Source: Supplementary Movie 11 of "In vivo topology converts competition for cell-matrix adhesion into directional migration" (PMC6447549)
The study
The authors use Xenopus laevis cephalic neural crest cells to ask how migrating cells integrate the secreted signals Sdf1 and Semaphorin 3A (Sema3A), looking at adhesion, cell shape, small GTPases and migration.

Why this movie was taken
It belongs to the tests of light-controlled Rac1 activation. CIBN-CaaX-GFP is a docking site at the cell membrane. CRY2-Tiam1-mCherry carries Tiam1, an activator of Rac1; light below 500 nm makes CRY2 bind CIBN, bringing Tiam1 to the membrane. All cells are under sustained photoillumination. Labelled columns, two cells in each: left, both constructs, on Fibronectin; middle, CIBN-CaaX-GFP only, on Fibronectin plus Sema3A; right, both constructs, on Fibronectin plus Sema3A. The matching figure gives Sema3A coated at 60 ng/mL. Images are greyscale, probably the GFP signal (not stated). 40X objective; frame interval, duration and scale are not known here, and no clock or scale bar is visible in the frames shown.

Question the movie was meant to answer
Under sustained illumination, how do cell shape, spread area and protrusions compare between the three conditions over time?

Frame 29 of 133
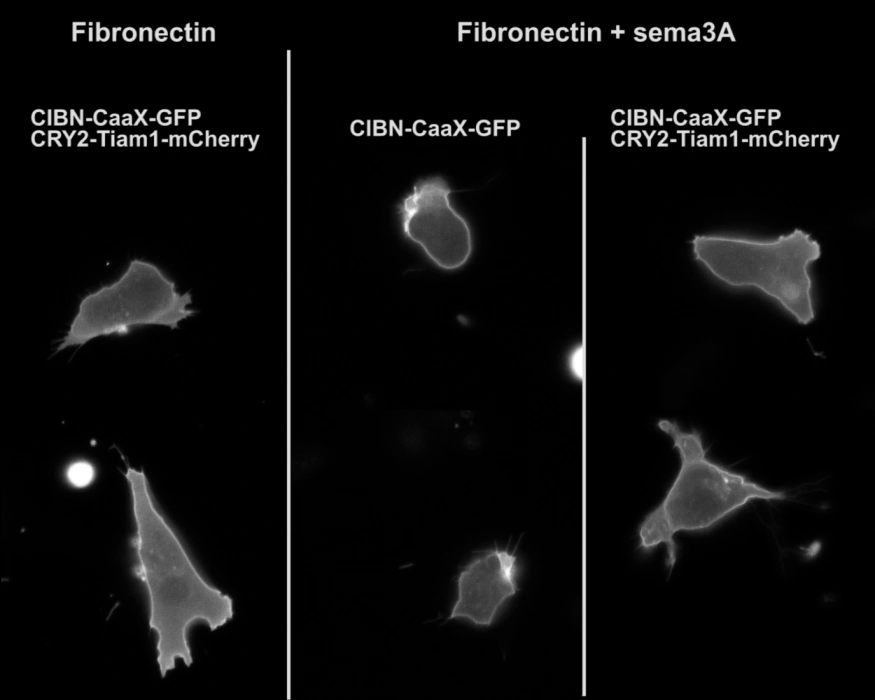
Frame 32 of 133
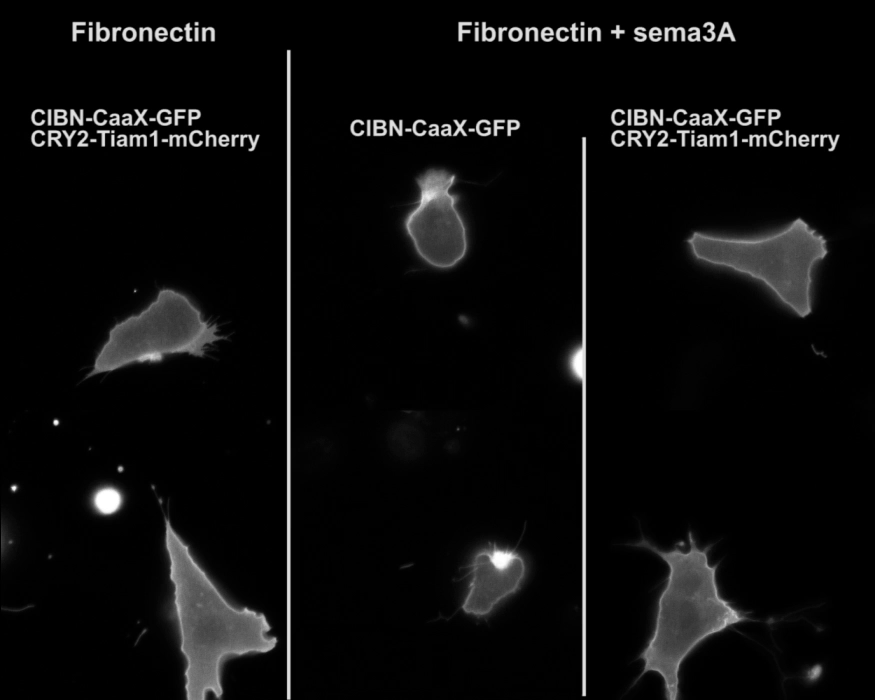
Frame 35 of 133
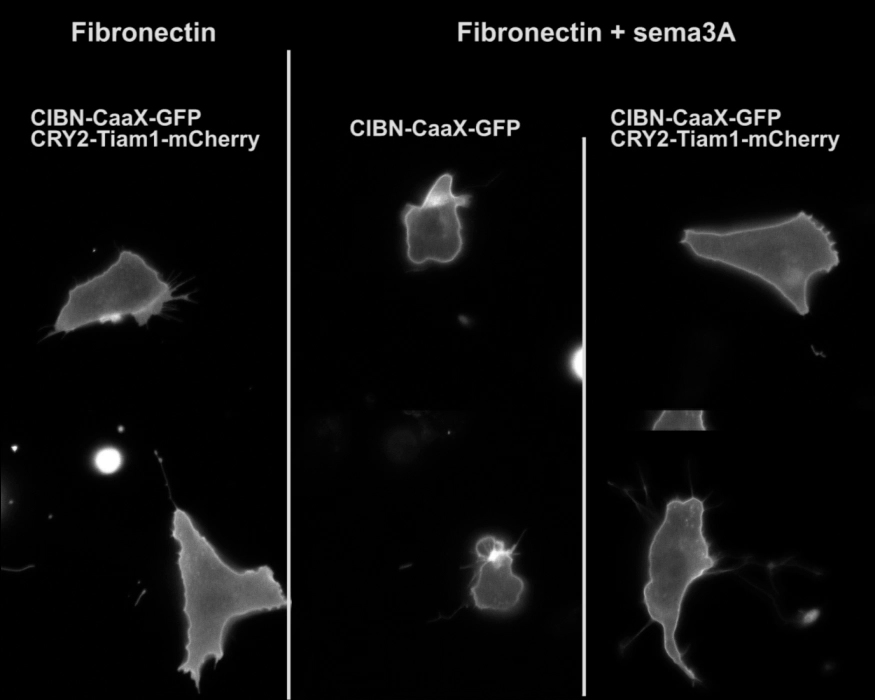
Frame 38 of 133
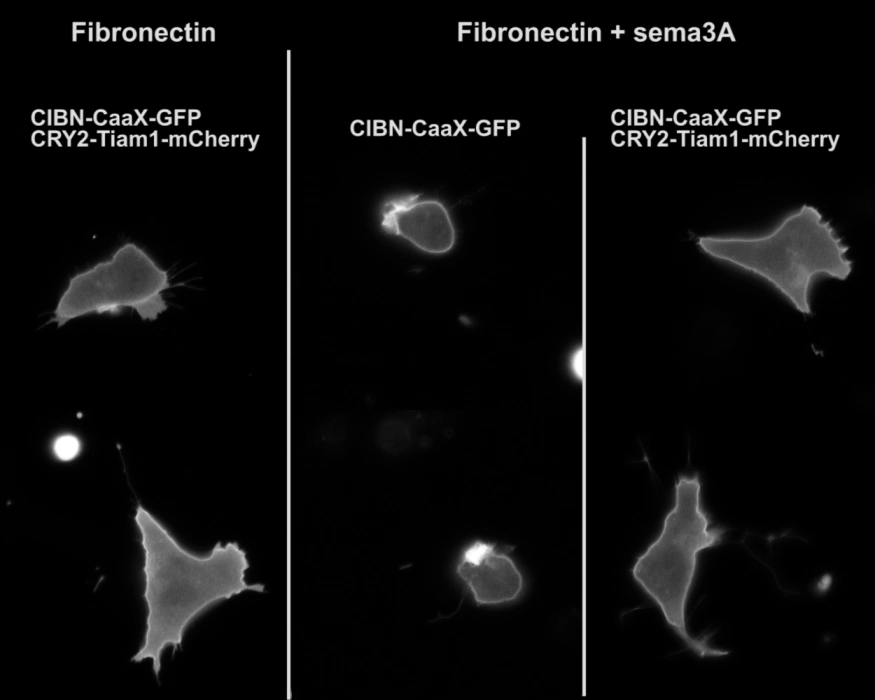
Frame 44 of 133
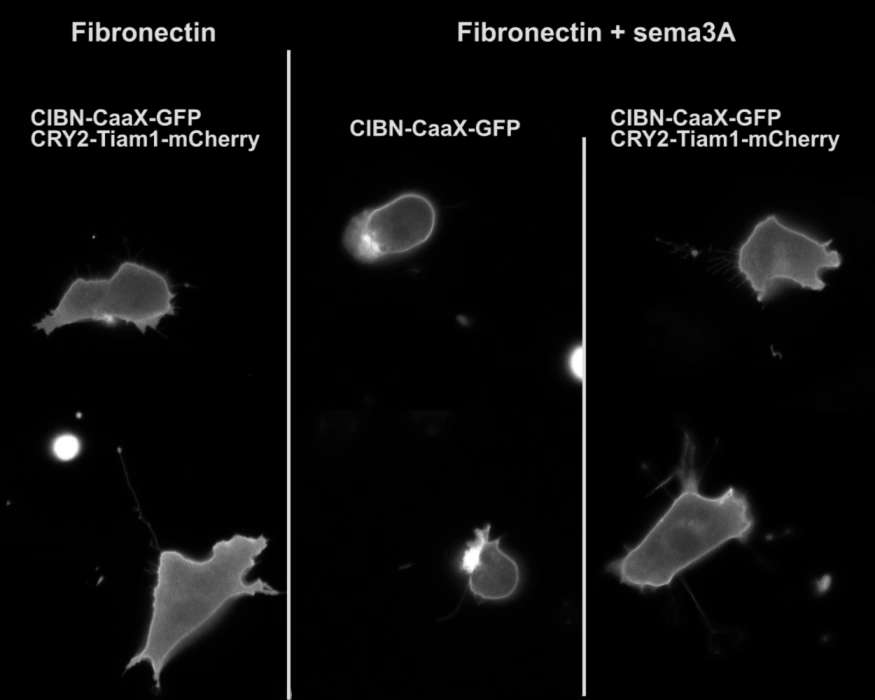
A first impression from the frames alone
A rounded, poorly spread cell travels with its membrane patch in front. Seen: after its finger collapses, the smooth oval body shifts over successive images toward the side carrying the patch, while the field stays still and a faint fibre is left behind. It never forms a broad lamella. Inference: Sema3A may leave cells able to move in a low-adhesion, bleb- or ruffle-led mode, so loss of spreading would not equal loss of motility. Alternatives are passive recoil toward a remaining contact or rolling.

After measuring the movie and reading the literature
One rounded Sema3A cell follows its membrane patch
In this movie one of two poorly spread neural crest cells on the repellent Sema3A moved about half its own width in three minutes behind a small ruffled sheet of membrane, a single event that fits the slowed but persisting cell movement the paper already plots.

The tests that would show how this cell moves (actin, adhesion, traction, inhibitors, faster imaging) cannot be run on this movie. The one test of generality that could be run, in the second rounded cell, failed. What follows is about one cell.

Movie 11 contains fifteen different pictures, looped three times, at one per minute, so the event is four pictures, about three minutes. In that time the body of the upper CIBN-only cell on Sema3A shifts 31 to 39 pixels, roughly half its diameter, however it is segmented. Debris in the same panel does not drift. Front and rear edges both advance and the cell enters ground it had not covered. The bright patch lies on the leading side in three of three steps. The first reader saw this correctly.

It is not this cell's constant habit. The patch also leads at the start, but between frames 14 and 35 body movement is unrelated to it, and the largest three-step shift, frames 14 to 23, happened then. Some movement is therefore probably recoil. The lower cell moves only 12 to 16 pixels in the same window, and over the whole record its alignment is no better than chance once the patch is left out of the body measure. Its panel also lacks a fixed mark.

At native brightness the patch is a small serrated fan with spikes, not a smooth balloon. A small ruffling lamella is the best reading, by inference. A bleb-led mode is unlikely: stable-bleb cells do not move on open adhesive surfaces, and the paper measures lower RhoA under Sema3A. That adhesion is lower is shown by the paper, but not for this cell.

Other movies do not clearly repeat it: the LifeAct cell swaps protrusions but barely shifts, the EB3 cell stays put, and the light-switching movie is not a fair test. Outer columns jump, so no speed comparison is possible.

That loss of spreading need not be loss of movement is already in the paper: Fig. 5 plots single cells on Sema3A that are slower but moving, while Figs 4 and 6 show small, poorly protruding cells. The run, collapse and reorientation cycle was described for single Xenopus neural crest cells in 2010, and the authors describe tumbling to reviewers. What remains is one three-step example in a rounded cell on Sema3A: a new case of a known behaviour, of low interest.

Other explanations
1. Passive recoil or contractile shift toward a remaining contact, about 15%. For: the finger had just collapsed, fine fibres persist, and a similar-sized shift in 14-23 occurred without patch lead. Against: in 35-44 the patch itself advances past the lower-left fibre into ground with no visible tether.
2. Bleb-led/amoeboid mode, about 8%. For: smooth round rear, lowered adhesion (Supp. Fig. 5). Against: serrated sheet-like front; RhoA lower under Sema3A (Fig. 6a); stable-bleb cells do not move on unconfined adhesive 2D. 1-min images could miss short-lived blebs.
3. Rolling or flow, about 5%. For: weakly attached cell. Against: debris static, travel follows the patch. The lower cell's different direction is weak evidence because its panel has no fiducial.
4. Drift or splice, under 2% for this panel; real in outer columns.
A contribution of blue light or CIBN expression to the behaviour is not excluded by any test here; it would modify, not replace, these options.

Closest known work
Nearest: PMC2913244 (opened, passages), Xenopus neural crest: single cells alternate runs with tumbles marked by protrusion collapse, and make small unstable protrusions. Same: run/collapse/reorient. Differs: no Sema3A, not rounded cells. PMC6447549 (source, opened): same condition, motility reduced but present; no shape-step link. What is left as new: one example (n = 1 cell, 3 steps) of such a run in a rounded cell on Sema3A. PMC8714065 (opened, passages): Sema3A lowers neural crest speed, directionality unchanged. PMC4328143 (opened, passages): stable-bleb migration, fast under confinement, non-motile on open adhesive 2D. PMC4072770 (abstract opening only): Arp2/3 inhibition, low adhesion, amoeboid-like protrusions.

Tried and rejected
Lower CIBN-only cell as a repeat: withdrawn after the patch was excluded. 'Patch reorients before the body': withdrawn, depends on segmentation (a check against). Comparing speed with spread columns: panels jump, ball fiducial found in only 7 of 15 images. Fiducial search in the lower middle panel: no static spot, only shifting background. First debris window missed the debris, corrected in a check. Movie 10 as control: position jumps and Tiam1 present. Absolute speed: no scale in the movie. Random-angle p values ignore serial dependence, so not relied on. Literature searches found no direct Sema3A/neural crest/amoeboid precedent, which is not proof of absence.

